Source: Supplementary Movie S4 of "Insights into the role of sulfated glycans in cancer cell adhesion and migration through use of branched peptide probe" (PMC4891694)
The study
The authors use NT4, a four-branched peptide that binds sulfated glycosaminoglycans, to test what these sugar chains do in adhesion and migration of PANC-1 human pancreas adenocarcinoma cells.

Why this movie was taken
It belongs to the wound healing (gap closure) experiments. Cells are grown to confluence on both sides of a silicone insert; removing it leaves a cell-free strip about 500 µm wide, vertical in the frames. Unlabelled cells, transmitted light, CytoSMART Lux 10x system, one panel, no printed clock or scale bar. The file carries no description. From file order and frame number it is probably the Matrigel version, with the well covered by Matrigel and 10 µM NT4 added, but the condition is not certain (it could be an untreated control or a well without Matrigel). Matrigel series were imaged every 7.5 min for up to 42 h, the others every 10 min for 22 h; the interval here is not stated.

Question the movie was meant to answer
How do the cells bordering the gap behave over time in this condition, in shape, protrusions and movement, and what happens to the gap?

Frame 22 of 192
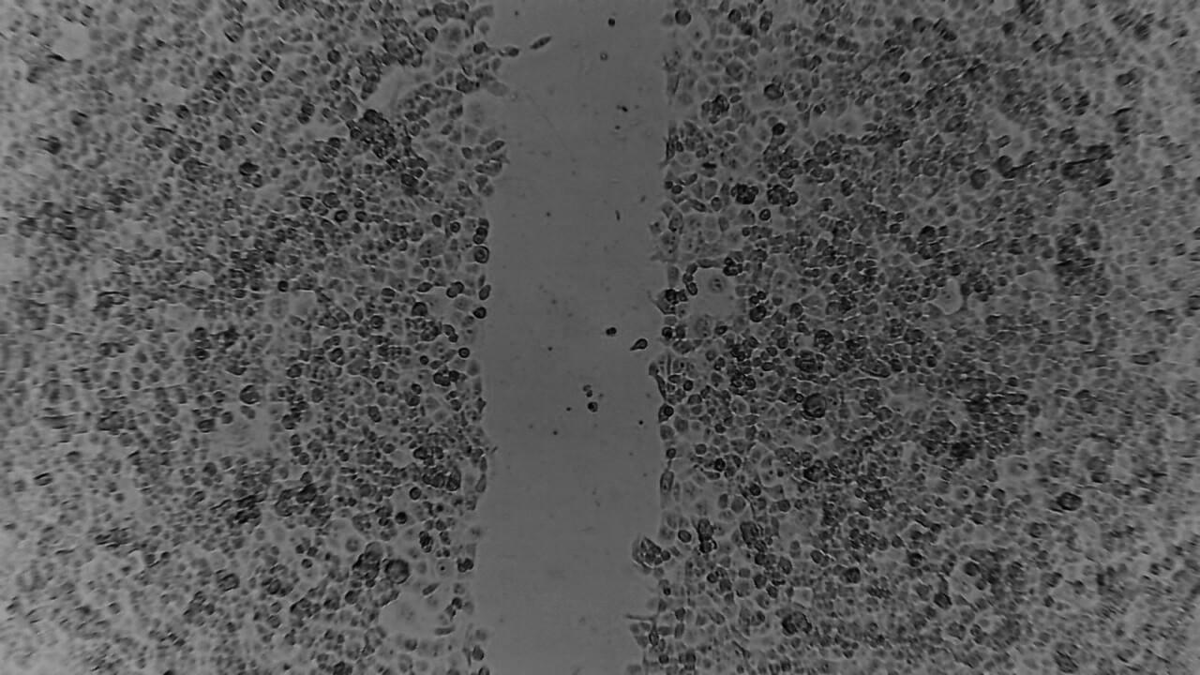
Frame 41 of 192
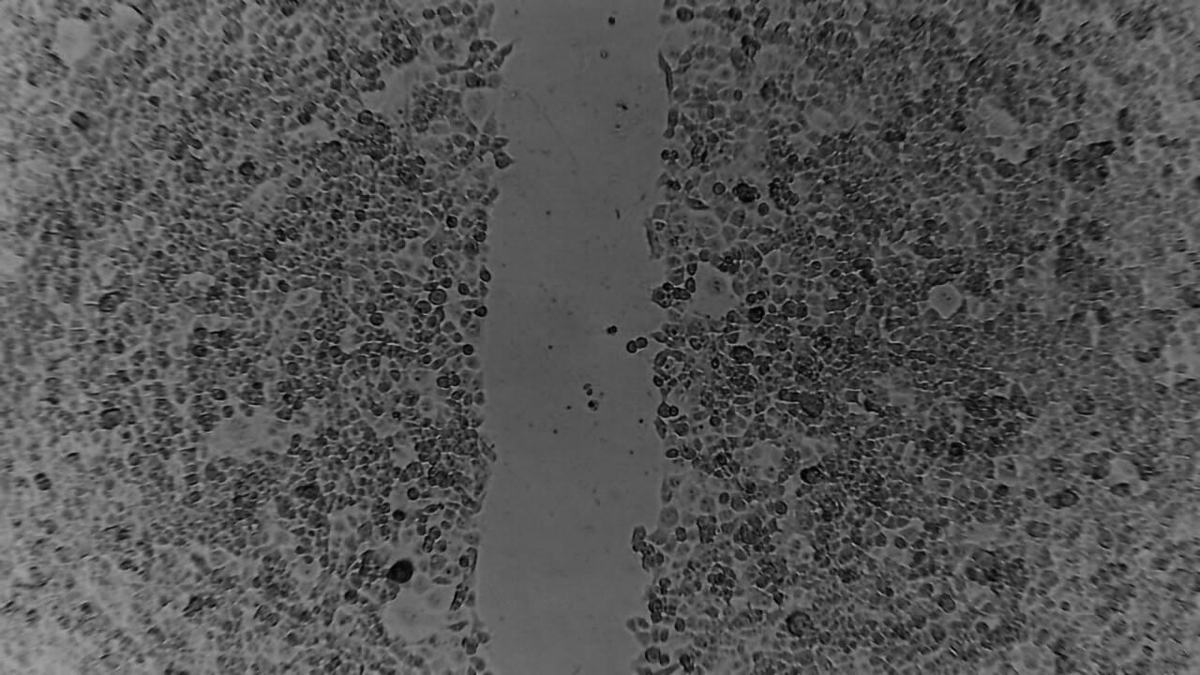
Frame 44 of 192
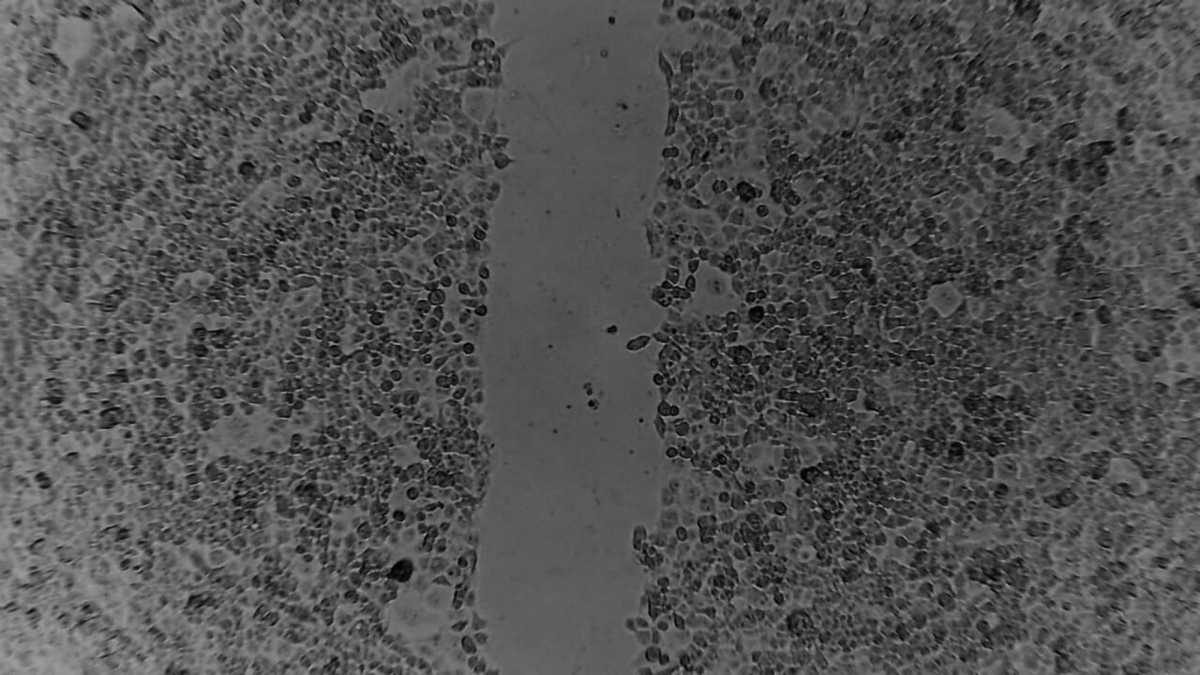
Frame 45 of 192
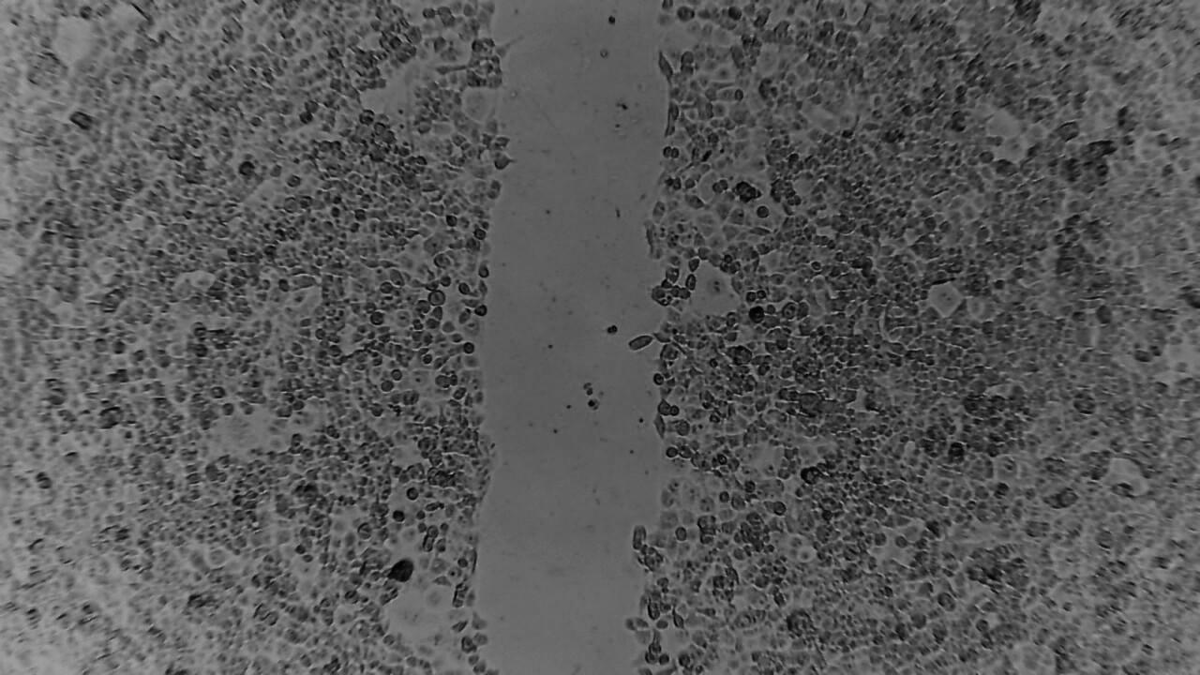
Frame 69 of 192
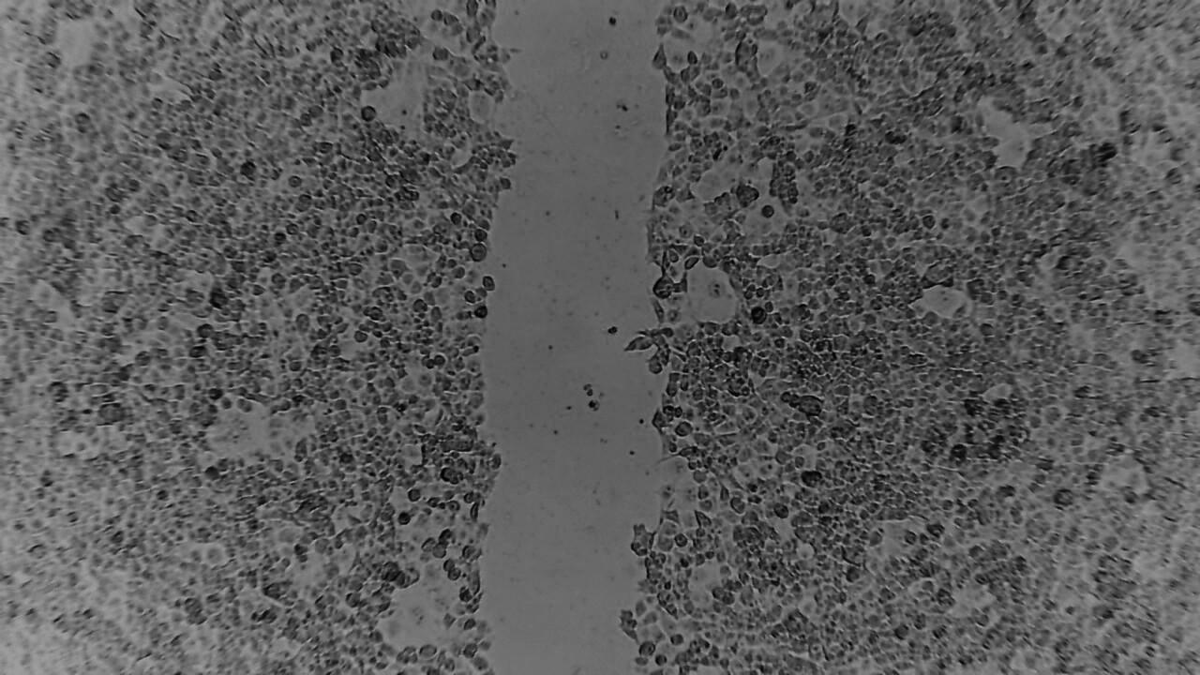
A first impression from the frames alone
Two successive escapes leave from the same stretch of border and stop at nearly the same place. The frames show one border cell emerging as a tilted spindle around frames 17-22, then being drawn back by frame 41. By frame 88 a second cell has left from almost the same height, with a similar tilt, and it stops at about the distance the first one reached. The second cell then stays there to the end, and a flat cell later fills its tail. Most of the border produces no clean escape, so a repeat at one site looks non-random. I infer a local cue: a trail of matrix or membrane left by the first cell, a substrate scratch (faint marks are visible in the strip), or a persistently motile clone. If the cue is a deposited trail, the first failed escape primed the second, and the shared stopping point would mark the end of the trail.

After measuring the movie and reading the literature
Second escaping cell retraces the first one's path
In one event in one well, a cancer cell left the wound edge, stopped and was pulled back, and about eight hours later a cell (possibly the same one) left the same spot along the same bent path and first came to rest in almost exactly the same place.

What is missing comes first. This is one pair of exits at one site in one well. Whether exits repeat beyond chance could not be tested: my search across the four movies missed even the known case. A test for a residue on the path was not significant.

The movie is the Matrigel plus 10 µM NT4 well, one frame every 7.5 min for 24 h. At the upper left border a doublet appears within the first hour. Its leading cell stretches into the strip, turns upward part-way, and rests as a tilted spindle at frames 18-22. It then rounds, recoils onto its partner, and the pair is taken back by frame 41. The outer part of the path stays empty for 58 frames, about seven hours. From frame 78 a spindle leaves the same spot, takes the same bend, and comes to rest at frame 87.

The match is closer than the first reader claimed: both first resting centroids average about (542,41), axes agree within 3°, and the outward runs take 8 and 9 frames. Best mask overlaps are 0.87-0.92, with other rest-frame pairs as low as 0.66. Surrounding cells differ, so this is not a copied frame or drift. The stop is less exact later: the second cell slips back 4 px, then rounds and drifts 5-7 px beyond the first stop. A flat cell advances along its tail and withdraws.

The shared bend and first rest suggest a fixed local guide; that is inference, at about 60%. The visible scratch misses the path, and a diffuse early streak lies below it. The first cell stopped there before any trail could exist, so a prior feature is as likely as a trail. Between the exits, protrusions at this site pointed in other directions, which counts against continuous steering. The second cell may be the first or its partner. A tether may set the reach: the first leader recoils and the second keeps a tail, and a right-border spindle also stops short.

The source paper reports lost directionality and kept protrusions, and no reused path in what I read; Figure S5 was read only as a caption. Path memory is known: epithelial cells leave long-lived footprints that guide later movement (PMC8257581), and fibroblast tracks guide cancer cells (PMC10431708). I call this a real, unusually exact single event, a possible new case of a known kind, with the mechanism open. Deciding it needs labelled cells, stains along the emptied path, and many borders.

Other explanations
1. Pre-existing substrate or gel feature (about 30%, half of the guide reading). For: exit 1 itself bent and stopped there before any trail existed; a faint diffuse streak is present in frames 2-6. Against: the streak lies roughly 10-15 px below the path at a shallower tilt; the sharp scratch-like line from (525,88) to (575,160) runs the other way and misses the path.

2. Same cell, or its partner, going out again without an external guide (about 15% as the whole explanation; about 40% that the second cell is the first cell or its partner, which is also compatible with a guide). For: the doublet was drawn in here and a protruding cell stays here from frame 39 to 78. Against: does not by itself explain the same bend; identity is lost.

3. Mechanical tether sets the reach (about 10% as the whole explanation). For: the first leader recoils to its partner; a faint tail joins the second cell to the border. On the right border a spindle's tip also stays near one place from about frame 50, so stopping short is ordinary here. Against: does not explain the bend.

4. Chance (about 15%). Two exits only, with best frames chosen.

5. Drift or copied frames: excluded.

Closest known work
Nearest, opened in passages: PMC8257581, d'Alessandro 2021. MDCK, Caco2 and RPE1 cells leave long-lived footprints that determine their later path; a second batch moves more freely on conditioned substrate; cells reverse at the edge of the visited area. Same: a visited path is reused. Differs: mostly patterned fibronectin lines, no gel, many cells, footprint tested. Left as new here: one instance at an unpatterned wound border under Matrigel with NT4, with a close match of bend and first rest, and no test of a footprint.
PMC10431708 (opened in passages): fibroblast membrane tracks guide cancer cells. Same: a path read by another cell. Differs: other depositing cell type, tracks labelled.
Abstract only: PMC9091308, hyaluronan- and vesicle-rich trails in breast cancer cells; PMC8956187, self-reinforcing contact guidance; PMC10980809, existing microtracks as routes.

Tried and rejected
Residual trail: path intensity before, between and after against 44 shifted controls: not significant. Scratch or mark: none on the path in averaged backgrounds. Vacated-and-refilled search: finds the S4 site with the dark-blob detector; lesser refills elsewhere reach 0.76. Texture version for all four movies found 0 pairs, including 0 for the known S4 case, so uninformative. An earlier version printed nothing. First S3 registration failed by frame 73, so the S3 maps of a check are unreliable; redone in a check.

